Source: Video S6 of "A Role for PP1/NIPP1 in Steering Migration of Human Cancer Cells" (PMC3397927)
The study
The authors apply a steady direct-current electric field to cultured human cancer cells, film them, and test what the protein phosphatase PP1 and its regulatory partner NIPP1 do in cell migration.

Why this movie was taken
It is the NIPP1-depletion condition in PC-3-M cells, a highly metastatic human prostate cancer line; Video S5 is the matching non-target control. The cells carry an IPTG-inducible shRNA against NIPP1 (gene PPP1R8), switched on with IPTG for several days. They are on a laminin-coated plate in a shallow chamber at 37°C. According to the general methods, the field is 200 mV/mm, applied for 3 h through agar-salt bridges. The cathode is to the right, so the anode is to the left. Single panel, greyscale transmitted light (looks like phase contrast), no fluorescent marker. The methods give one image every 5 min for 3 h; the file has 36 frames. No clock or scale bar is visible in the first and last frames.

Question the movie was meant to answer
How do PC-3-M cells with NIPP1 depleted move in an electric field, and does their movement have any bias along the field axis?

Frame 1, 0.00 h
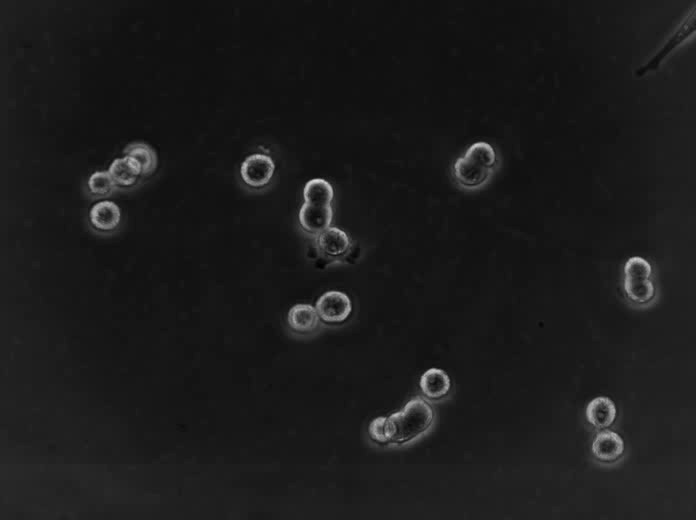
These PC-3-M prostate cancer cells are resting on laminin, mostly still round and unpolarised, so directional crawling has barely begun. Normally such cells grip laminin through integrins, push out an actin-driven lamellipodium at the front and use myosin to retract the rear. A steady electric field can bias which side becomes the front. In other cell types it is thought to redistribute charged membrane proteins and to polarise receptor and PI3K signalling, steering cells toward one electrode.

NIPP1 is a mainly nuclear partner that directs the phosphatase PP1 to selected substrates and, in other work, helps EZH2 silence genes. Days of shRNA induction therefore probably change motility largely through altered gene expression. The movie asks whether depleted cells still crawl, and whether they favour the cathode (right) or the anode.

Almost every cell is a bright-rimmed sphere, the phase-contrast look of a thick, poorly spread body. Many sit in doublets or short chains, which could be recent daughters or cells that clumped during plating. The lowest cell of the central trio is an exception: dark, flat patches around its base are probably early adhesive protrusions. Rounding probably reflects recent seeding, although weak adhesion after depletion is possible; one frame cannot separate them or show viability.

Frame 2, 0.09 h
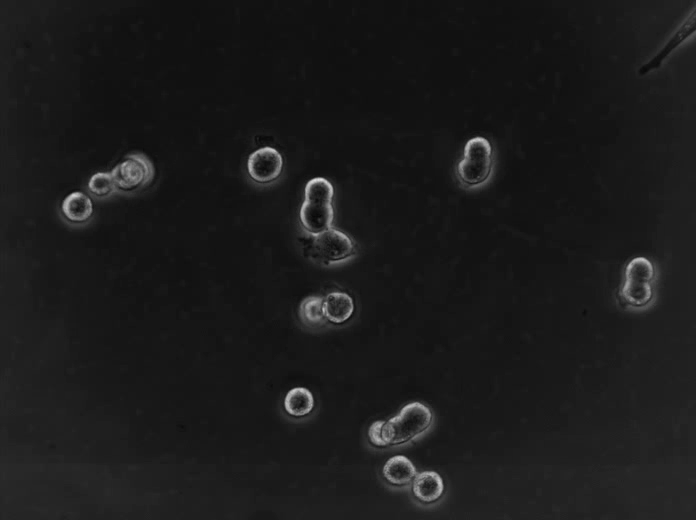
The cells are now sorting into those that grip laminin and those that do not. The lowest cell of the central trio is spreading: in about five minutes it has changed from a sphere to a flatter, tapered body, with dark, irregular protrusions on its anode side and a point on its cathode side. Actin-driven protrusion stabilised by new integrin adhesions probably drives this. With both ends active, it has no clear front yet. The doublet farthest toward the cathode has a small dark protrusion at its base.

The single sphere above the lower cluster and the nearby pair have left their places. If the spheres now to the anode side and below are the same cells, they travelled several cell diameters, far too fast for crawling. They were probably unattached and carried by fluid flow, perhaps with some electrophoresis of their negatively charged surfaces. Such drift should not count as galvanotaxis. The anchored doublets barely moved, so directional migration is still not evident.

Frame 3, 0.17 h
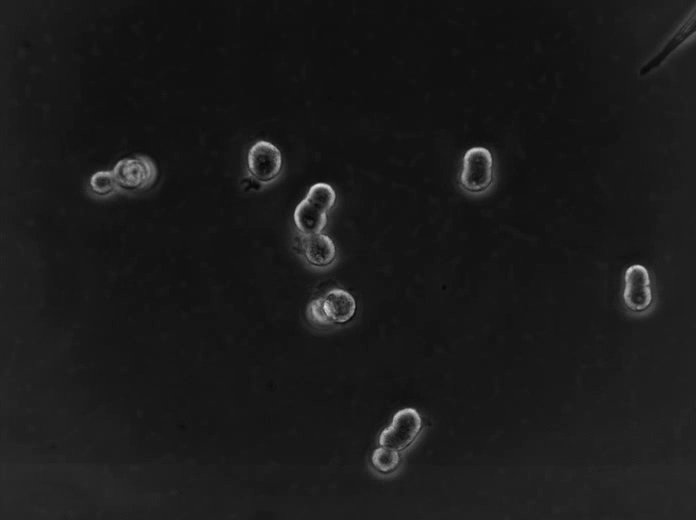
Cells are extending protrusions but not holding them. The lowest cell of the central trio has rounded up again, losing its cathode-facing point and leaving only faint dark patches on its anode side. The spreading I described earlier was therefore a brief trial, probably because new integrin adhesions were too weak to resist cortical actomyosin tension. The single cell above and to the anode side of the trio has become oval, and the small dark protrusion above it is gone while a similar one now lies below. Its active edge seems to have switched within minutes, with no lasting front along the field axis.

In the two cathode-side doublets the cleft has become shallower, perhaps as partners enlarge their contact, although a change in tilt could look similar. The lower cluster has pivoted so its small sphere now sits at the base.

Four isolated or loosely paired spheres have vanished, supporting detachment and drift. Attached cells show no clear net migration.

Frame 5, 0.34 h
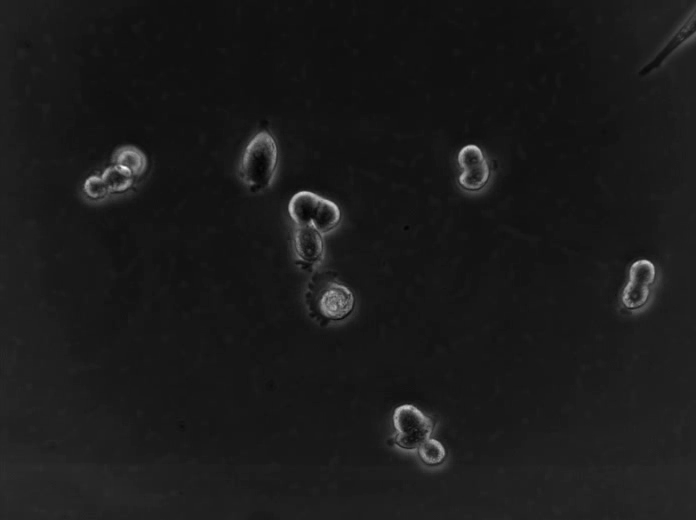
Several cells now hold on to laminin better, but their protrusions still do not agree on a direction. The single cell above the trio has stretched into a spindle with dark adhesive patches at both ends, lying nearly perpendicular to the field. Many cell types align this way in electric fields, but one cell could do so by chance, and its two active ends probably pull against each other.

In the pair below the trio, one cell has spread a thin, scalloped lamella mainly toward the anode, while its rounded partner appears to have shifted on top of it. The lower cluster extended a stalked protrusion toward the cathode, then largely withdrew it as a patch appeared on its anode side. The trio's lowest cell has moved its protrusions to its base.

Partners swing around one another, as in the trio's upper doublet, so they cohere while gripping laminin poorly. Clefts in the cathode-side doublets have deepened again, so their earlier shallowing was probably tilt or shape fluctuation rather than lasting contact growth. No shared net migration is evident.

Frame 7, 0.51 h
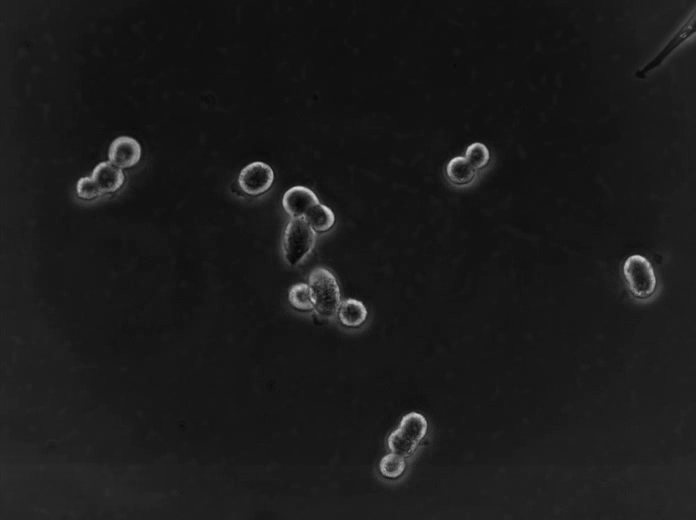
Cells are still changing between gripping and rounding faster than they can settle on a front. The single cell above the trio lost its spindle shape within about five minutes, pulling its body toward its former lower end. This probably means the adhesions at its upper end gave way to actomyosin contraction. It now probes with a small dark protrusion on its lower, anode-facing side, so the perpendicular stretch was transient rather than stable field alignment. By contrast, the trio's lowest cell has lengthened, its body filling toward the tapered tip where it had dark protrusions.

Below the trio, the spread cell has drawn in its scalloped lamella and become oval. Its rounded partner probably slid off to the anode side. A sphere now on the cathode side was probably drifting or previously hidden, as division seems too slow to explain it.

Elsewhere, partners keep pivoting: the lower cluster's small sphere swung from its cathode side to its anode side. The cells farthest toward the cathode lost their cleft, possibly through overlap. No shared directional migration is evident.

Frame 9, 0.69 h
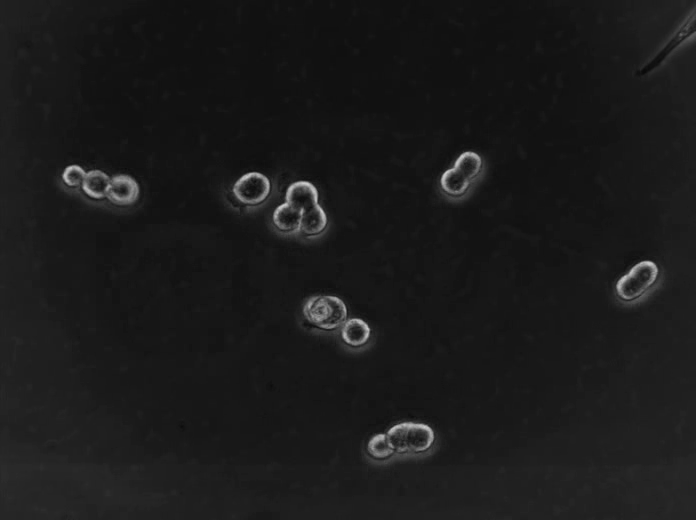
Contraction is again outrunning adhesion, and the cells that had spread most have rounded up. Within about five minutes the trio's lowest cell lost its tapered tip and was drawn up beside its partners, leaving a compact triangle. Its laminin adhesions probably yielded to cortical actomyosin tension while cell-cell contacts held. The elongated cell below first pushed a ruffled, dark lamella from its base, mostly on the anode side. It then retracted almost all of it, and its rounded partner moved over it.

The anode-side chain and the lower cluster swung to lie more nearly along the field, the lower cluster mostly in the last five minutes. Such quick pivoting probably reflects few anchoring points, with contraction or fluid drag turning the group, rather than crawling. The doublet farthest toward the cathode showed a clear cleft only while it lay along the field, then looked nearly smooth again as it swung partly back. Its outline therefore probably follows how the pair is tilted rather than a change in contact.

The single cell still probes on its lower, anode-facing side. Displacements remain small and mixed, with no shared bias.

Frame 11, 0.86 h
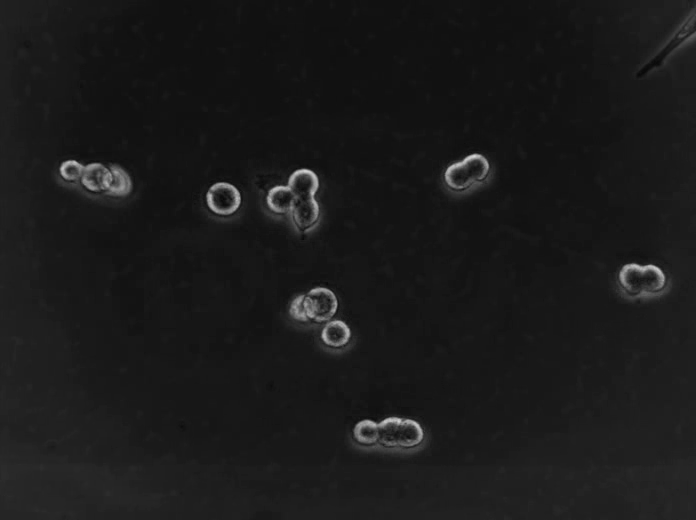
Several central cells have now shifted toward the anode, but the largest move does not look like ordinary lamellipodial crawling. The single cell moved in two similar steps, almost one cell diameter in about ten minutes, while losing its dark protrusions and rounding up. Released adhesion followed by flow or electrophoretic drift is plausible, since negatively charged cells are pulled toward the anode. Rolling on a few remaining contacts, or active blebbing, could also do it.

The free sphere below and the lower cluster also moved anodeward, whereas the two cathode-side doublets pivoted closer to the field axis and shifted slightly toward the cathode. A bias shared by all cells is therefore still not shown.

The trio's lower cell is gripping again: its base narrowed to a tip ending in a dark spot, probably a new adhesion. This points across the field, so it gives no electrical front. Below, the smaller partner slid off its larger neighbour to the anode side, again suggesting loose attachment.

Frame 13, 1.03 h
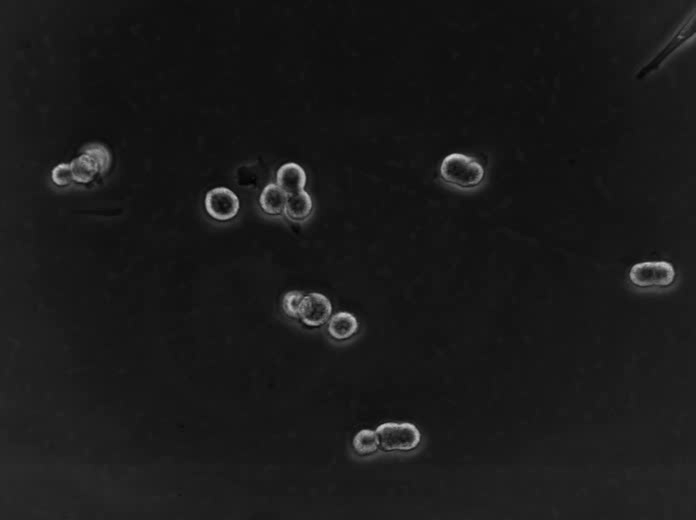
The central trio now makes its most crawl-like move so far, toward the anode. A thin, dark sheet spread on its upper, anode-facing side and persisted as all three bodies shifted that way by up to about half a cell diameter. Meanwhile the lowest cell stretched against its basal attachment, then rounded up, leaving a dark spot just below. This order suggests actin-driven protrusion, traction on laminin and myosin-driven release at the opposite end. The sheet's link to the trio is not visible, though, so it could be material left by the single cell.

That single cell has almost stopped, which argues against steady electrophoretic drift unless it has re-anchored.

The anode-side chain and the pair below the trio also moved anodeward, the chain while pivoting. The doublet farthest toward the cathode moved cathodeward, as did the small sphere beside that pair. The lower cluster extended and withdrew an anode-side protrusion without net travel along the field. An anodal tendency is emerging, but it is not shared.

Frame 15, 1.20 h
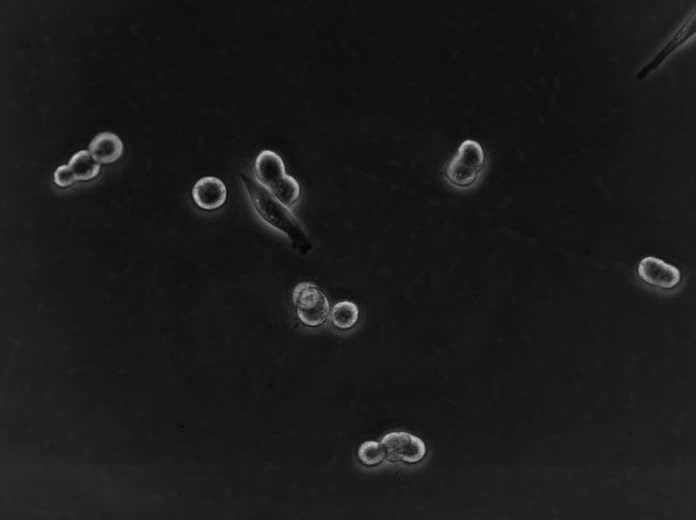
One cell of the central trio has made the strongest attachment to laminin so far. Within about five minutes its rounded body flattened into a spindle, and it lengthened further over the next five. This is fast enough that it probably drew on folded surface membrane and existing attachments. The spindle runs from near the former dark sheet to just beyond the dark spot below the trio, so both were probably footholds of this cell. That weakens my earlier front-and-rear reading of the trio's anodeward move. Its broad, dark lower end advanced slightly on the cathode-facing side while the upper tip held and tapered, a possible front and tail, but it has not yet travelled.

Its two rounded partners shifted anodeward by over half a cell diameter, perhaps pushed aside. The single cell resumed anodeward movement without visible protrusions, whereas the lower cluster and farthest doublet edged cathodeward. The other cathode-side doublet swung nearly perpendicular to the field, and the anode-side chain unfolded. The anodal tendency is still not shared.

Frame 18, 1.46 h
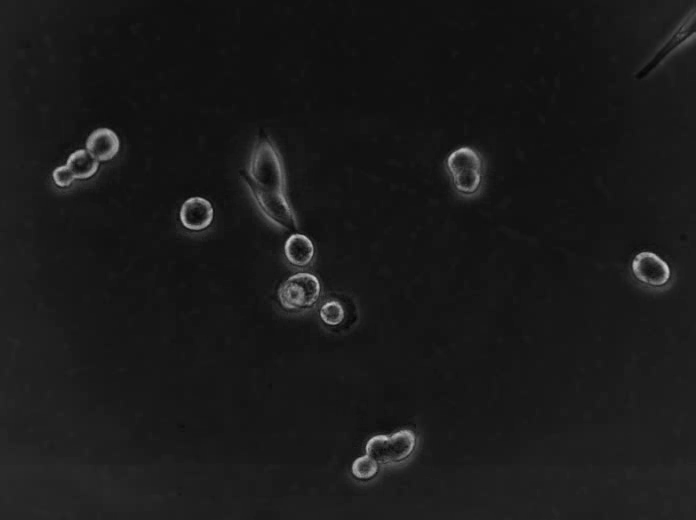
Adhesion is being traded among the central trio's cells rather than kept by one leader. The spindle cell pulled up its narrow upper end and gathered its body over the broad lower foot, then rounded up, apparently becoming the sphere now at the trio's base. Myosin-driven rear release probably produced this step of about one cell diameter, mostly across the field and slightly cathodeward. The possible front-and-tail arrangement I noted was therefore brief.

The two formerly round partners meanwhile flattened and gained pointed ends. One process reaches the spindle's old upper foothold, perhaps using adhesive material left there, although close contact leaves a swap of cell identities possible.

Below, the small sphere spread a dark lamella mainly toward the cathode, yet its body shifted slightly anodeward, so protrusion and displacement disagree. The single cell also moved anodeward, but farther across the field. The cathode-side doublet only pivoted, and the farthest reversed slightly anodeward. Attachment is improving locally without a shared directional response.

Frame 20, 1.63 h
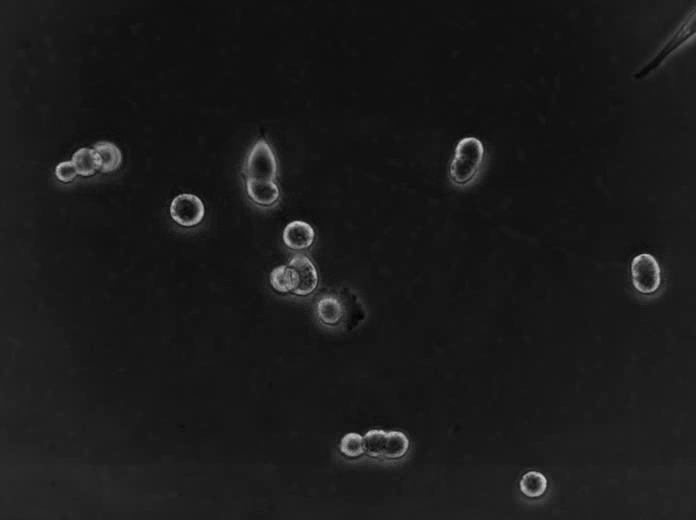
The central trio has come apart because one partner lost its grip, while a neighbour has made the clearest cathode-facing protrusion so far. The trio's lower flattened cell pulled in its lower pointed process within about five minutes and rounded against its upper partner, leaving a dark trace where that tip had been. Its upper, anode-side process let go more slowly, still showing as a thin remnant after five minutes and almost gone after ten. Actomyosin tension probably broke its contacts with laminin and the basal sphere. The upper partner shortened into a teardrop but kept its upper foothold.

The small cell below has kept its lamella for about ten minutes and widened it toward the cathode with a ragged edge, yet its body has hardly moved. Actin is protruding there, but traction or rear release is probably insufficient.

A sphere entering from below travelled more than one diameter in five minutes, diagonally anodeward, probably as drift. Several rounded cells shifted across the field in the same sense, so weak flow may contribute. The single cell and lower cluster moved anodeward, the latter while pivoting along the field; such passive-looking steps weaken the case for anodal steering.

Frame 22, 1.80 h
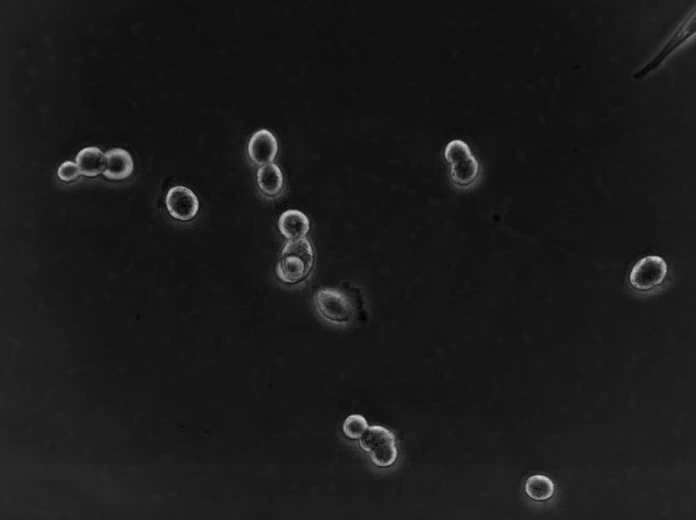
The small cell below the trio is now moving its body into its cathode-facing lamella, so those adhesions probably bear traction. Its round body stretched and flattened toward the cathode, reducing the dark sheet to a ragged strip, but the sheet's outer edge barely advanced and the opposite end did not let go. This is still mostly spreading, with only a small shift of the cell's centre, and one cell cannot establish cathodal steering.

The trio's teardrop cell instead shortened toward its upper foothold, moving about half a cell diameter across the field, and lost its pointed tip. Its rounded partner followed through a narrow contact, probably pulled along by cell-cell adhesion. The single cell again shows dark protrusions on its upper, anode-facing side after a small step that way.

The recently arrived sphere nearly stopped and edged cathodeward, so its earlier drift was not steady electrophoresis. The chain also shifted cathodeward while other groups mainly pivoted or moved across the field, leaving no shared bias.

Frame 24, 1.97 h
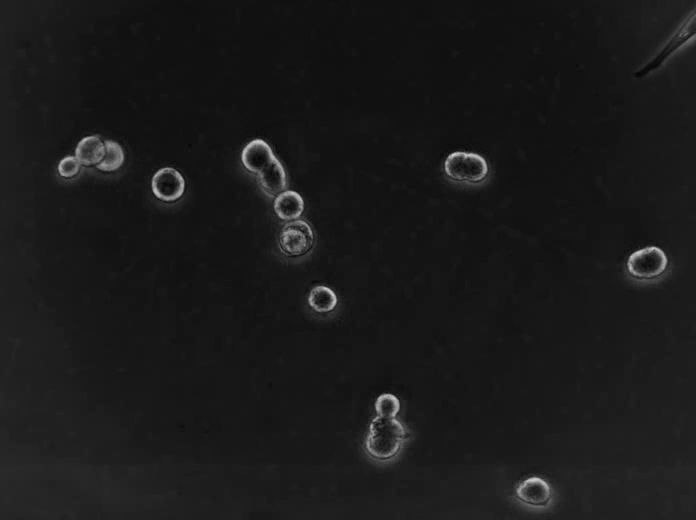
The small cell below the trio has lost its cathode-facing foothold, so its adhesions there could not hold the body against contraction. It stretched further along the field, with dark patches now at its anode end. Within the next five minutes it rounded up about half a cell diameter anodeward. The cathode-side contacts probably gave way first under actomyosin tension, which weakens my reading that they were bearing traction for cathodal movement.

The basal sphere, carrying its larger neighbour along, moved across the field while the lower partner above stretched toward it, so the trio rejoined. The single cell shifted the same way and anodeward, losing its dark protrusions. This common sideways motion probably includes weak flow, as field-driven steering would not be expected at right angles to the field.

The recent arrival near the bottom now has pointed edges, so it is probably gripping laminin. The lower cluster holds a thin cathode-side process as its small sphere swings cathodeward, and the nearer cathode-side doublet merely pivots along the field. No shared bias appears.

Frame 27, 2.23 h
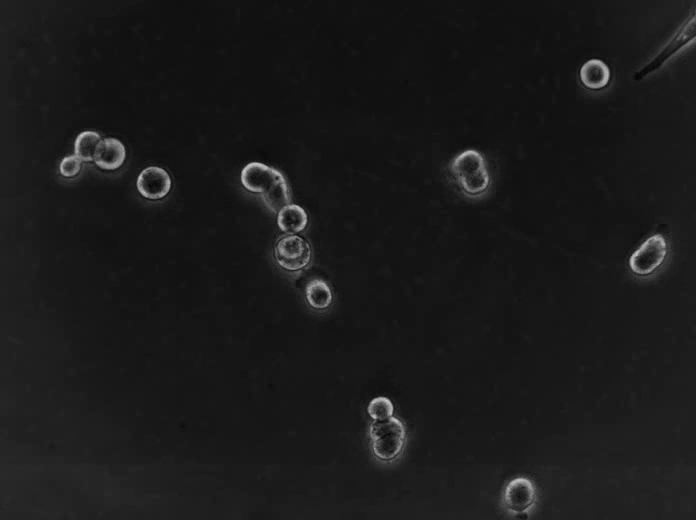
Adhesive protrusions are lasting a little longer, but they mostly point across the field, so they give the cells no electrical front. The small cell below the trio grew a dark lamella on the side facing the trio and held it for about ten minutes, while its body edged only slightly that way. The farthest cathode-side doublet pushed out a dark protrusion and lengthened toward it, and the protrusion then shrank. The nearer doublet swung from along the field to nearly perpendicular.

In the trio, the top sphere moved down beside its flattened partner as the lower cells shifted in the same sense, probably through cell-cell tension or weak flow.

The largest movement is anodeward: a round newcomer entered from the cathode side and covered about three diameters in five minutes, too fast for crawling and probably flow or electrophoretic drift. The single cell and the recent arrival also shifted anodeward by about half a diameter. The arrival lost its pointed edges, though a small dark foot later appeared below it, so its earlier grip was brief. This anodal tendency appears mainly in rounded, weakly attached cells, so it is not good evidence of galvanotaxis.

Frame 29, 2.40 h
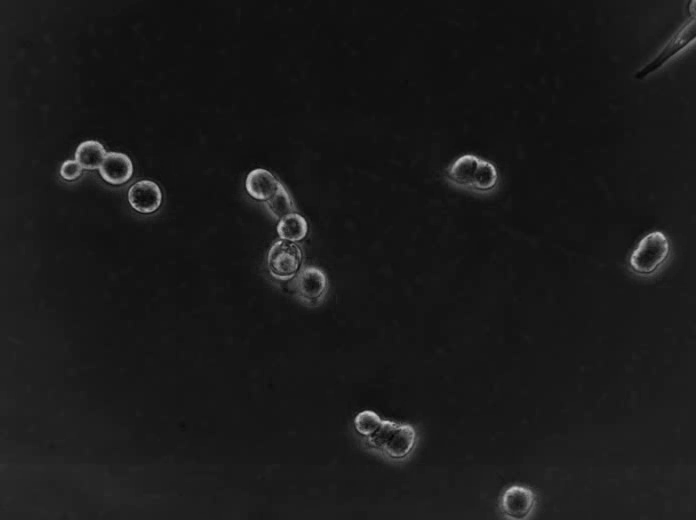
One cell now moves its body the way its protrusion points, but mostly across the field. The small cell below the trio shifted over a third of a diameter toward the dark lamella it had kept facing its neighbours, with a slight anodeward component. The lamella probably bore traction, though a pull from the larger neighbour is possible. That neighbour became oval and moved anodeward as the smaller round outline within it slid to its lower edge and bulged out there. This partner has slid on and off the larger cell before, so simple overlap is likelier than internalisation.

The nearer cathode-side doublet and the lower cluster each swung closer to the field axis, showing dark anode-side protrusions that then faded, without clear net travel. The farthest doublet lost its protrusion and stayed put.

The single cell, trio and chain again shifted in the same sideways direction, while the long process of a cell at the cathode-side edge kept its foothold. Stage drift is therefore unlikely, leaving weak flow plausible. The round newcomer vanished within five minutes, supporting passive transport. Still no shared field bias appears.

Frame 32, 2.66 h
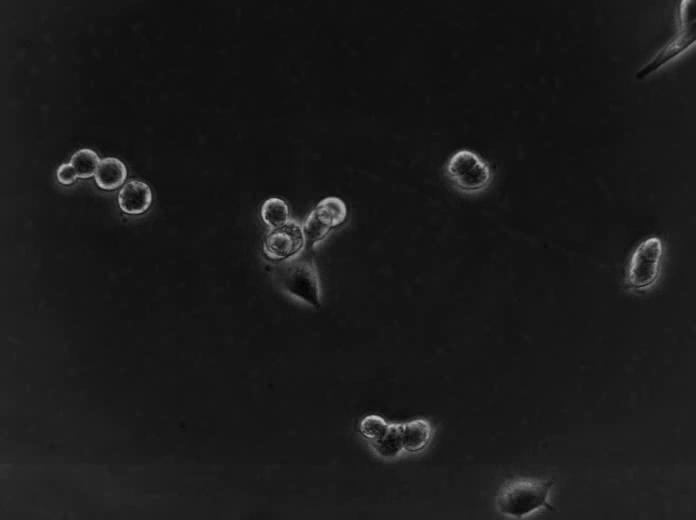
Two cells now grip laminin firmly enough to stay spread, but their ends point in different directions. The small cell below the trio flattened within ten minutes into a broad, dark wedge, with its lamella facing the trio and the anode side. Its pointed, cathode-facing lower tip then stayed fixed, so it looks polarised but has barely travelled. The recent arrival near the bottom sent out thin cathode-side processes, held them, and spread into a flat oval with only a slight cathodeward shift, so its earlier loss of grip was temporary.

In the trio, the upper sphere and its elongated partner apparently swung about two cell diameters cathodeward in the last five minutes. Their lower contact probably acted as a hinge, making this tethered rotation rather than crawling, though a swap of spheres is possible. The oval neighbour keeps its inner round outline as it moves, but that sphere juts past its edge as a bright crescent. It therefore more likely lies over or under the larger cell than inside it.

The single cell and chain edged anodeward while the lower cluster lengthened cathodeward. Better adhesion has still not produced a shared bias.

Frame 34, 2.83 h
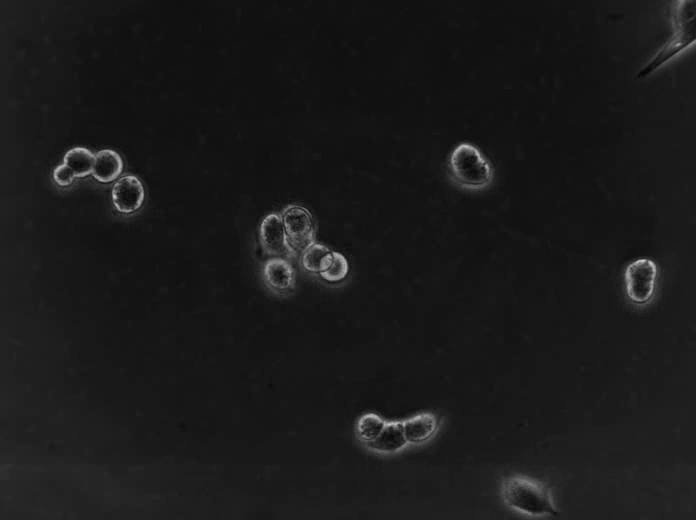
The cell below the trio has failed to turn its broad spread into sustained crawling. It kept its wedge for about five minutes, then rounded up with its centre roughly two-thirds of a diameter nearer the anode, on the side of its former lamella. Myosin-driven contraction probably freed the cathode-facing tip, but the lamella collapsed too. This single anodeward step corrects my reading that its grip was firm.

The cell near the bottom held on, replacing its cathode-side processes with one tapered tip while barely travelling.

In the trio, the paired spheres swung downward as the other two cells turned the opposite way about each other. Uniform flow alone cannot explain this, so contact tension or local hinges probably contribute. The oval neighbour turned with its inner round outline still in place, which shows the two stay coupled. A partner held against its surface would turn with it just as an engulfed cell would, so this does not show internalisation.

The single cell edged anodeward, the lower cluster reached cathodeward, and the farthest doublet lost its protrusion and moved across the field. No shared bias appears.

